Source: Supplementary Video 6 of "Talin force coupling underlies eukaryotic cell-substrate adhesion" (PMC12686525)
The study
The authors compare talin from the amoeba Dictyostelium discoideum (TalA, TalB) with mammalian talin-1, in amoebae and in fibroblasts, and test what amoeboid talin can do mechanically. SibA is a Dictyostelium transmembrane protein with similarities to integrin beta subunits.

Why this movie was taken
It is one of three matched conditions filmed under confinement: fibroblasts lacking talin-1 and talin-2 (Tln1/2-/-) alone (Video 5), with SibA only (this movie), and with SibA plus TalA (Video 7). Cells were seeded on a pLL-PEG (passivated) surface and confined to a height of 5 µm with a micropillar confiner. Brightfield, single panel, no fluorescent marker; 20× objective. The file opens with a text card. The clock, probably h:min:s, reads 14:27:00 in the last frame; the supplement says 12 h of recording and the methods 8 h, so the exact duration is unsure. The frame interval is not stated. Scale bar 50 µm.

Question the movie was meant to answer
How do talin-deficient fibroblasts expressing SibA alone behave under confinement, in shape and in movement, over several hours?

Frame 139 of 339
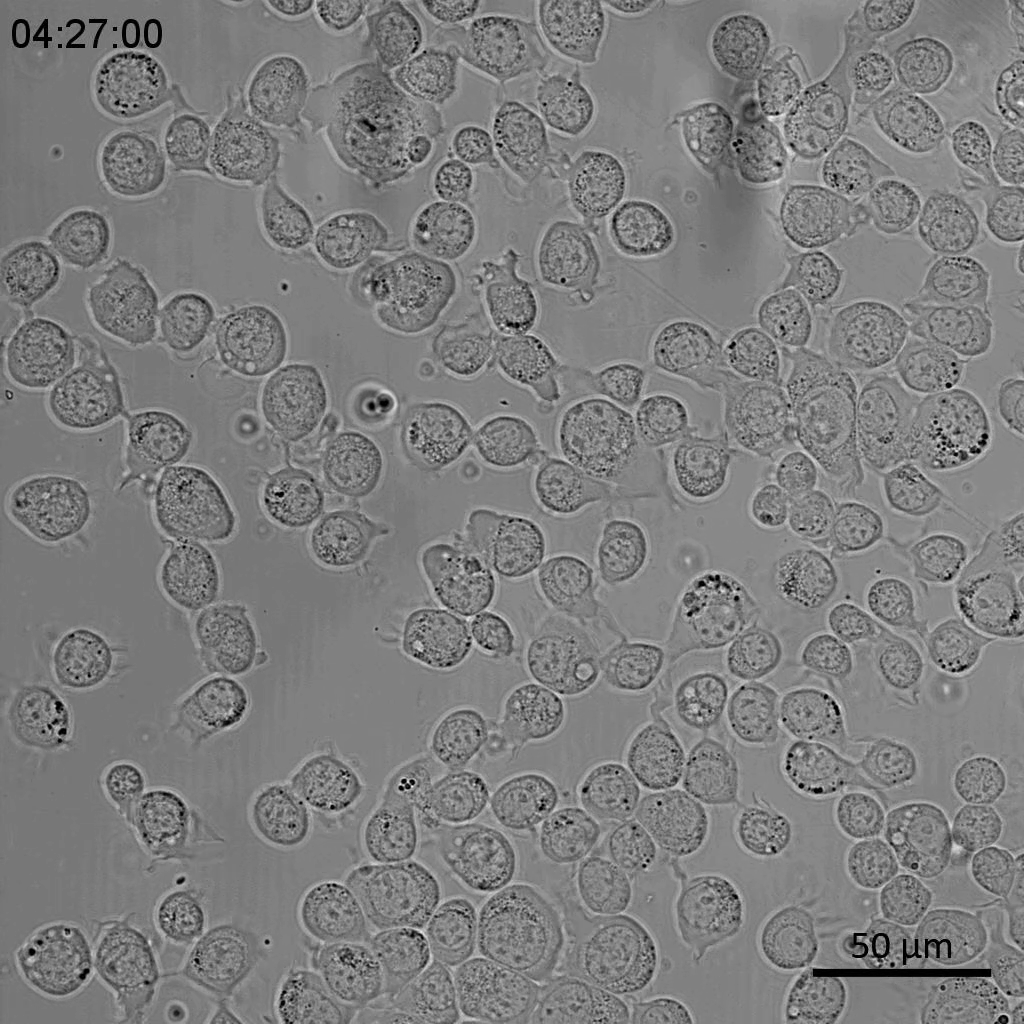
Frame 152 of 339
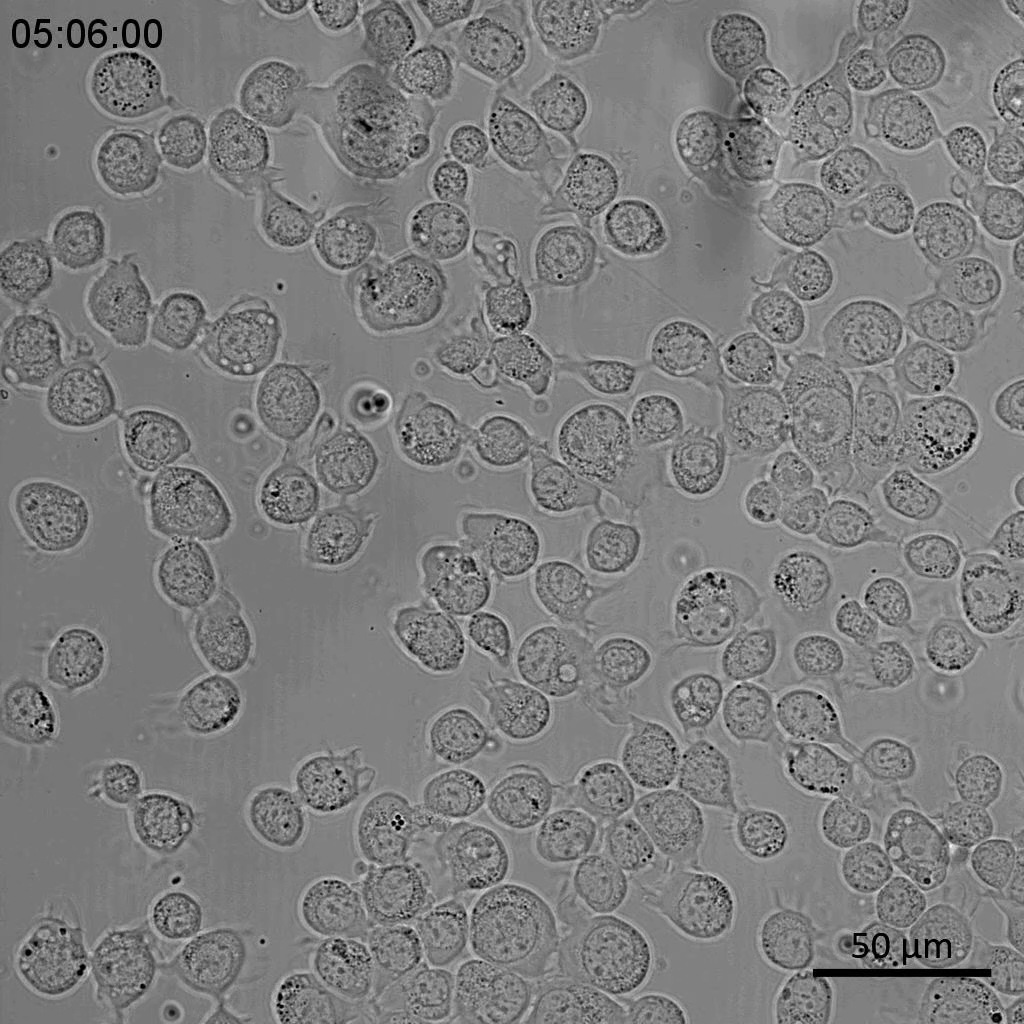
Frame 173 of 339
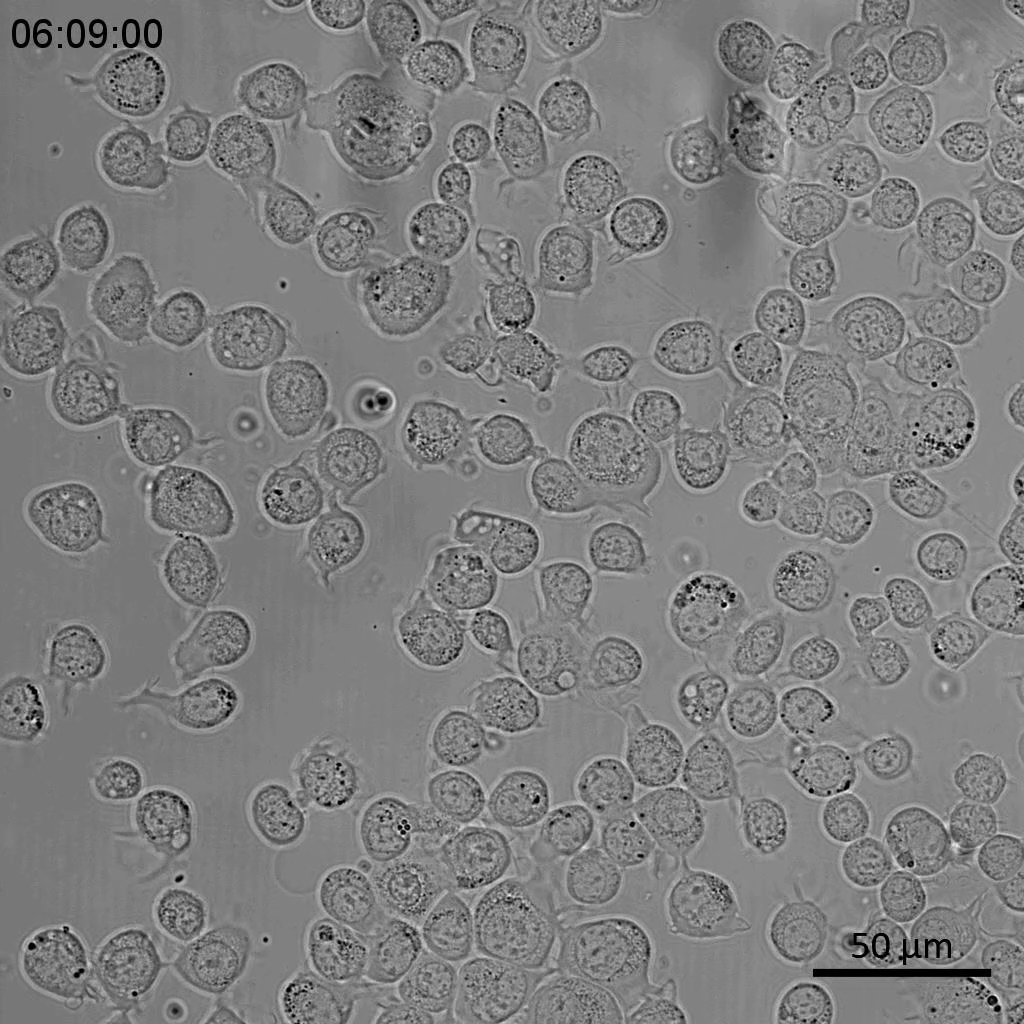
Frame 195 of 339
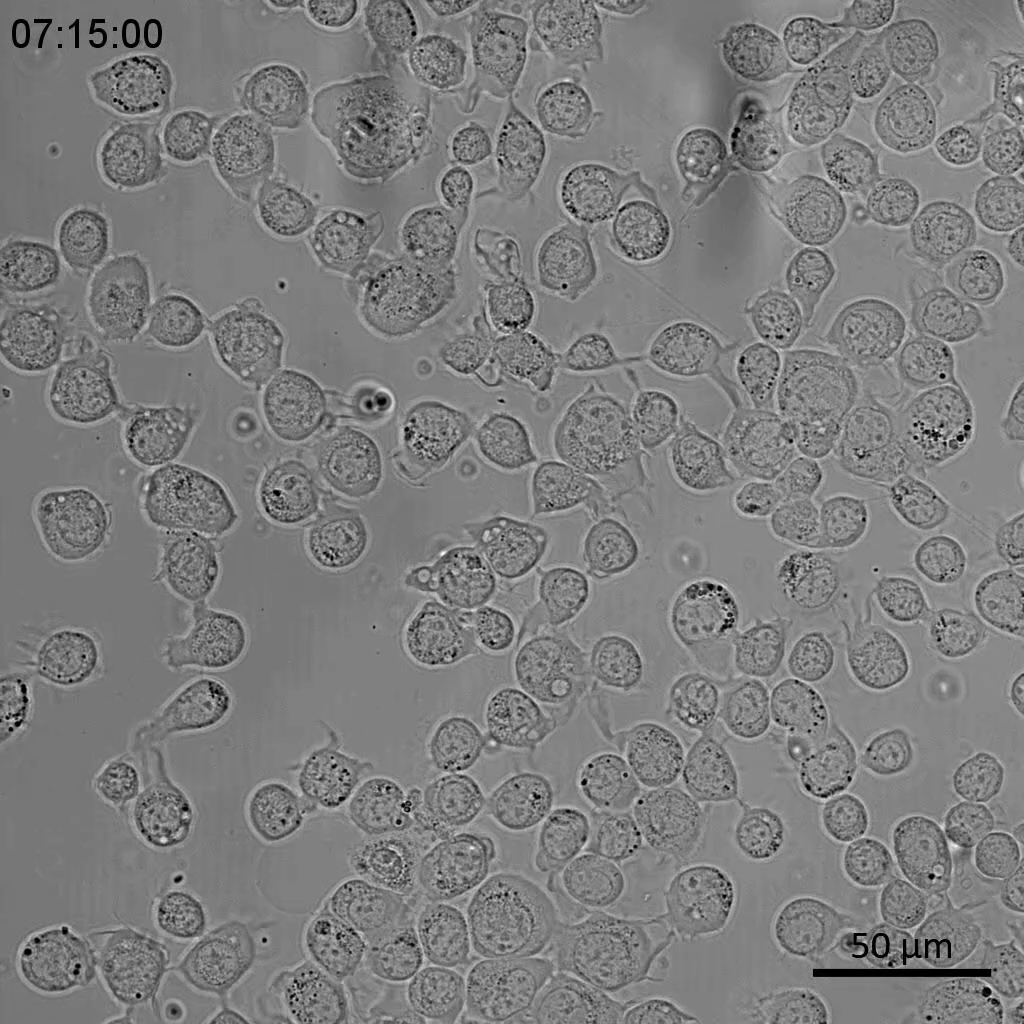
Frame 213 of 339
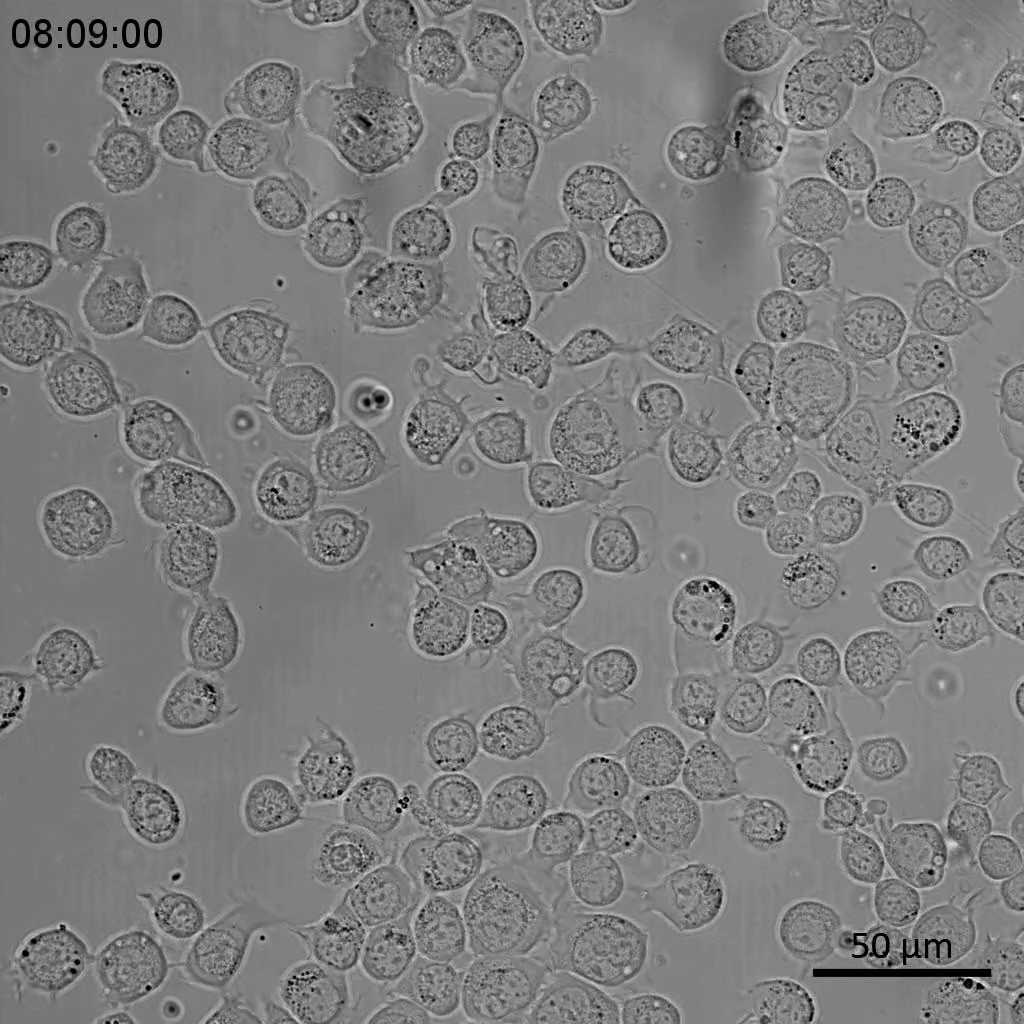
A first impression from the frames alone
Three adjoining cells stop mid-gesture and keep almost the same shape for more than nine hours, without rounding or swelling. The notes do not describe this. Up to about 4:18-4:45 these cells still change outline: the upper one sends a process away from the pair and the right member of the pair is pear-shaped. From about 4:45 to 14:27 the loop-shaped appendage and the angular outlines look nearly identical in every sheet, while adjacent cells swap spikes, sheets and tails. Other extensions in this movie relax and their cells round up, which the notes attribute to cortical tension. These do not, so the cells have probably lost cortical turnover and tension (a death that leaves the shape fixed, unlike the swelling deaths), or they are firmly anchored to something. That three neighbours stop at about the same time suggests a local cause or spread between cells. Stationary dead cells would also lower the median displacement in automatic tracking.

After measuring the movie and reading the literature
Three touching cells freeze in mid-gesture
Three touching fibroblasts squeezed under a low roof stop moving within about half an hour, and their bodies and main protrusions largely keep their irregular outlines for the remaining 9.6 hours, without rounding up or visibly swelling, while neighbouring cells stay active.

Talin-null fibroblasts carrying SibA, squeezed to 5 um, mostly stay in place but are far from still: they swap spikes, veils and tails for 14 hours. In one place three touching cells do something else. This is one event in one of three movies.

For the first hours all three are plainly alive. They touch from the first frame, their granules rearrange, and they push out veils. From about the second hour their interiors become quieter, first in the upper and left cells, last in the angular one. The edges remain active, and in the last half hour the upper cell throws out folded, beaded sheets. Then the edges stop. The upper appendage and a thin fan between the lower cells, reshaping up to frame 145, are fixed from 146 (clock about 4:48); the angular cell's foot slows from about 137 and is fixed by 147. The left cell has no protrusion of its own that I could date.

Nothing restarts. Correlation over 15 minutes is 0.97-0.98 in all parts at frames 160-250, against 0.59 in a live neighbour. After 8.4 hours the three bodies match their earlier image at 0.82-0.91 and the loop at 0.74, the neighbour at 0.26; the thin fan has fallen to 0.40. Maps of the field show no other large multi-cell block that arrests and persists.

The first reader offered lost cortical activity or anchorage. Anchorage fails: late in the film the cells shift by up to about 10 um and turn 15-19 degrees in the same sense while fixed marks hold still. Whether the group turns as one solid is not shown, since a single template no longer fitted after frame 259. Terminal loss of activity remains, most simply death without swelling, or deep energy failure. No viability or actin marker exists, so neither death nor setting of the cytoplasm is tested.

Why three is open. Contact spread, a shared insult, cytoplasmic bridges and coincidence cannot be separated; two of two further neighbours that I followed stayed active. The nearest paper I opened, on ferroptosis spreading by contact, reports ballooning, which is absent here.

In Videos 5 and 7 the dead cells I saw are rounded, bubbly or broken. One in Video 5 is equally still for hours, so the unusual part is the kept protrusions, not the stillness. My search there was limited. The paper reports stationary SibA cells and tracks; I found no mention of this arrest or of viability scoring in fibroblasts. Three cells would hardly alter its displacement median (inference). A viability dye with an actin reporter under confinement would settle it.

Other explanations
1) Firm anchorage of live cells (5%). For: extended protrusions, no displacement to about frame 260. Against: interiors freeze too; cells later move up to 36 px (about 10 um) and turn 15-19 degrees.
2) Wall defect, debris or frozen video (<2%). Against: live neighbour changes in the same crop, no duplicated frames, cluster moves against fixed marks.
3) Reversible dormancy or energy-depleted rigor in viable cells (20%). For: gradual interior quietening, nuclear ring in L; activity-dependent glassy mechanics are known (abstract). Against: no recovery in 9.6 h. Brightfield cannot separate it from death.
4) Ordinary apoptosis or swelling necrosis (5%). Against: no fragmentation or ballooning. But a dead remnant in Video 5 also stays still for hours, so stillness alone is ordinary for dead cells; the kept protrusions are what differ.
As to the cause of the grouping (not exclusive of the above): contact spread, a shared local insult, cytoplasmic bridges or coincidence are all untested. For contact: all three touch from the first frame. Against: 2 of 2 further neighbours followed in a check (one tethered to M, one beside U) stayed active. Ferroptosis in particular: reported with membrane ballooning, not seen.

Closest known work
Nearest paper opened: PMC11947162 (passages only), ferroptosis spreading through membrane contacts. Same: adjoining cells die together. Differs: induced trigger, lipid-peroxidation readout, membrane ballooning. Left as new: the kept shape, without ballooning, in three touching confined cells; mechanism unknown.
Abstracts only: PMC11639682, ferroptotic trigger waves about 5.5 um/min (long range, whereas here 3 cells); PMC10209042, activity-dependent glassy mechanics with ATP-depleted cells (no spontaneous group arrest); PMC7771078, neighbour calcium after laser death of a heart cell (deliberate injury).
Eight title/abstract searches found no report of spontaneous shape-preserving arrest of adjoining confined cells; weak evidence of absence.

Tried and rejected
Anchorage, frozen frames and wall defect (above). Still block at left, frames 133-173, and two late blocks at frame 315: live cells. Whole-cluster rigid fit failed after frame 259, with a search that could have lost the cluster or included a neighbour. Interior contrast: no step at arrest. First debris control had wrong coordinates, redone in a check. Of flagged blocks elsewhere I viewed two in Video 5 (one long-dead rounded remnant; one area of live cells beside a vacuolated cell that collapses) and one in Video 7 (a live round cell). Not done: cell area, cell count, Brownian granule motion (3 min sampling is too slow), motility recomputed without the trio.

